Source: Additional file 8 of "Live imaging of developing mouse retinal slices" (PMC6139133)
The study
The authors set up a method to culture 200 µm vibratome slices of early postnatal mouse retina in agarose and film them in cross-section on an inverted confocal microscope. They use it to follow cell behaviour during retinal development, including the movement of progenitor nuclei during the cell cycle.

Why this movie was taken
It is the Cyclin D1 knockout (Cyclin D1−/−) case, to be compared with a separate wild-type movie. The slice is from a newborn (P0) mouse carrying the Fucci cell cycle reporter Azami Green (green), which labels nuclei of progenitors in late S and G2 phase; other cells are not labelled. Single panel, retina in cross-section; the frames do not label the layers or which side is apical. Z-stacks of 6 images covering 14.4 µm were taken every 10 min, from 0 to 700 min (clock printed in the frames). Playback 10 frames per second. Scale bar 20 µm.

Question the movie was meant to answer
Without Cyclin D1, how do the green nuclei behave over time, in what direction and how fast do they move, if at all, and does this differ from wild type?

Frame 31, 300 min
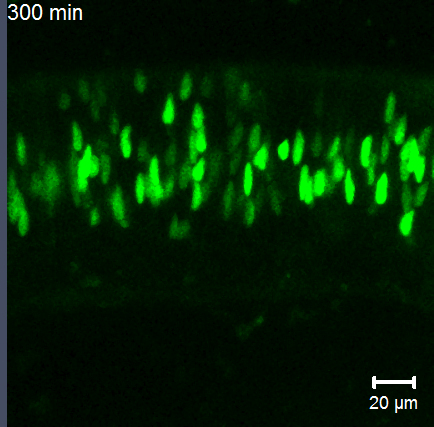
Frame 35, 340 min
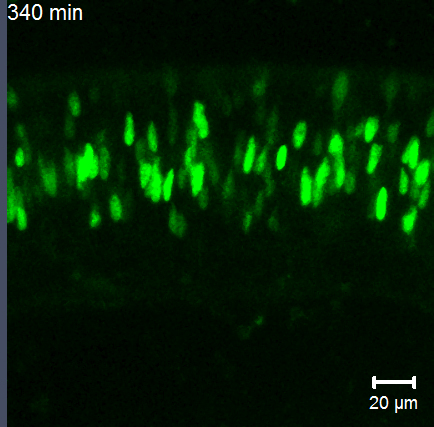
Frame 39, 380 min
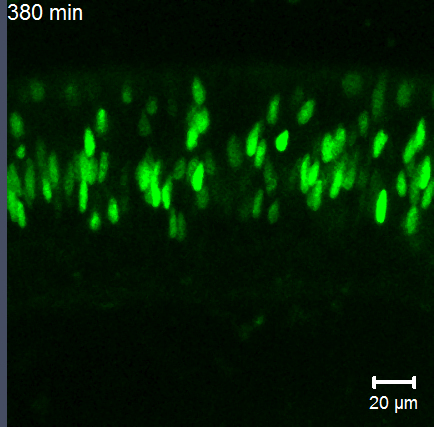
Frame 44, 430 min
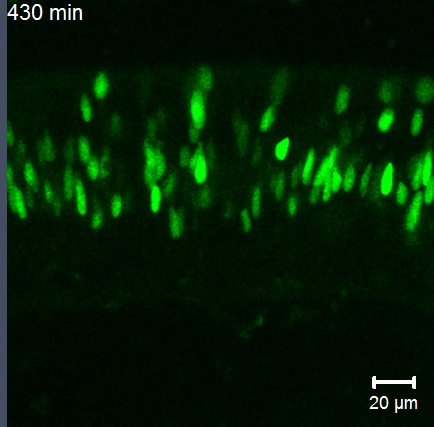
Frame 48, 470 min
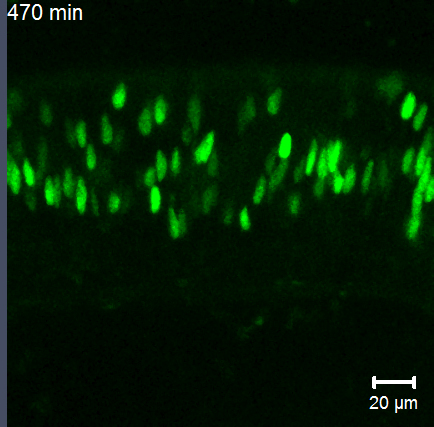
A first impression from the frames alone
One progenitor stays brightly lit and nearly stationary for almost six hours, then departs apically. Seen: the nucleus is very bright by about 290 min, stays within about 10 µm of its depth while neighbours pass it and go dark at the margin, then rises at about 640-660 min. By 700 min it has moved a little further and is still compact. Known: Azami Green (Geminin degron) persists until APC/C activity, so a long lit time means prolonged S/G2. Inference: this cell had a long S phase, a G2 pause or late checkpoint release. It was not arrested, and reporter level did not set its departure. From 660 min the profile is smaller and less saturated and a second nucleus lies just below it, so identity across the departure is not fully secure.

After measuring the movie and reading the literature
A bright progenitor waits, then moves, as usual
One dividing-cell nucleus in a mutant newborn mouse retina stayed lit and almost still for about six hours before moving toward the outer surface; the source paper plots two normal nuclei waiting about as long, and the wait is short beside the published length of DNA copying in these cells.

What could not be tested comes first. The movie has no marker separating S from G2, the nucleus is clipped for most of its wait, and no reliable lit-time distribution could be built in either genotype. Claims here concern one nucleus in one mutant movie.

The first reader saw a real event. In the Cyclin D1-null slice a nucleus about a third of the way down from the apical border brightens between 240 and 290 min and stays within about 10 µm of one depth until 640 min. It then climbs about 9 µm in a single ten-minute step and ends the file still lit, about 10 µm below the border. Frame by frame, the bright nucleus rises while its dimmer neighbour stays put on its own continuous path, so a swap is unlikely, though only single planes could exclude it. Tissue drift is far too small to explain the step.

That the cell was not permanently arrested follows, since it left. That it had an unusually long S phase, a G2 pause or a checkpoint delay does not. Azami Green is on through much of S as well as G2. Published wild-type values are 24.4 h of S phase in vivo at P3, 16 h in explants, and about one hour of G2. Many green hours before departure are expected. At P0 the mutant's S phase is reported as shorter than normal, not longer, though a longer G2 was not excluded.

The source paper already draws this behaviour. Its wild-type plot has two nuclei whose black 'S' segments last about 375-380 min and end within about 10 µm of their start before apical runs; the text assigns such waits to late S. For the mutant those points were omitted before plotting, so this particular wait is not shown. Zebrafish retina shows the same sequence of stochastic movement and then a brief G2 run.

Several results count against a stronger statement. Few plotted wild-type traces wait this long, so six hours is seen but not shown to be common. My own wild-type match in Additional file 7 measured 510 min within 10.2 µm, but it merges with a second saturated nucleus for about fourteen frames and with another near its departure; only about 220 min is secure. A sampled look at Additional file 6 found a two-hour wait, not six. Automatic links gave long tracks in both genotypes, but they hop between crowded nuclei.

The best reading remains ordinary interkinetic migration at the long end of its range. A G2 hold in this one cell cannot be excluded, but nothing seen requires it or ties it to loss of Cyclin D1.

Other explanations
1. Prolonged S, G2 pause or late checkpoint release in this cell: about 12%. For: published G2 is about 1 h; the paper reports slower G2 migration in the mutant; waits this long are few in Fig. 5B. Against: Das et al. report S phase shorter, not longer, in Ccnd1-/- at P0, although they could not exclude longer G2. The movie cannot separate S from G2. That the cell was not permanently arrested is supported: it left.
2. Identity swap at frames 65-66: about 3%. Against: both nuclei have continuous paths. Single planes would settle it.
3. Horizontal cell or precursor: about 3%. For: similar depth to the KO2-bright row. Against: horizontal cells are KO2+ and their somata hardly move; this one departs.
4. Onset only: the nucleus entered the 14.4 µm stack rather than switching on, about 30%, compatible with any of the above. Its area grows from 91 px (frame 25) to 213 px (frame 30). The lit time would then be a minimum.

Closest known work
Nearest: PMC6139133, the source (opened): the same wait-then-rise in wild-type AzG+ nuclei. Left as new: only one mutant example, whose pre-migration wait the authors did not plot.
PMC2791877 (opened, passages): zebrafish retina, stochastic movement for about 90% of the cycle, then brief directed G2 movement. Same pattern; different species, faster cycle.
PMC8790539 (opened): mouse S 24.4 h (P3) and 16.0 h (explants), G2 about 1 h. Fixed tissue, no single-cell lit time.
PMC2694796 (opened, passages): Ccnd1-/- P0 cycle longer but S phase shorter. Population averages.
PMC3029264 (opened, passages): PAF arrests rat retinal cells at S/G2 and blocks apical migration. Shows that such a hold can exist, but induced by an added lipid.

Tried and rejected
- Wild-type counterpart in Additional file 7 (x about 280, y about 175): measured as lit 510 min within 10.2 µm. A frame-by-frame check weakened this: it is merged with a second saturated nucleus in about frames 14-28, so a swap is possible, and it overlaps another from about frame 53. The secure separate stay is about frames 28-50 (220 min).
- Additional file 6 (16 sampled frames): one nucleus stays near its depth about 380-500 min, then rises. No six-hour case was found; sampling is coarse.
- Automatic tracker: 20 mutant and 35 wild-type tracks of at least 360 min, but montages show hops between crowded nuclei and static background. Not used as a distribution.
- Bright-blob chaining: at least 300 min in 2 mutant and 5 wild-type chains; at least 350 min in 1 and 3. It caught the target only for frames 36-65 (290 min) and has the same linking risk.
- First greedy tracker jumped to neighbours before frame 25 and after frame 65; replaced by positions checked by eye.
- A second bright mutant nucleus at the basal edge stays at least 240 min, to the end of the file, without departing.
- Both movies fade over time, so late lit times are biased short.
- Literature search for single-cell S/G2 times in mouse retina found no distribution.

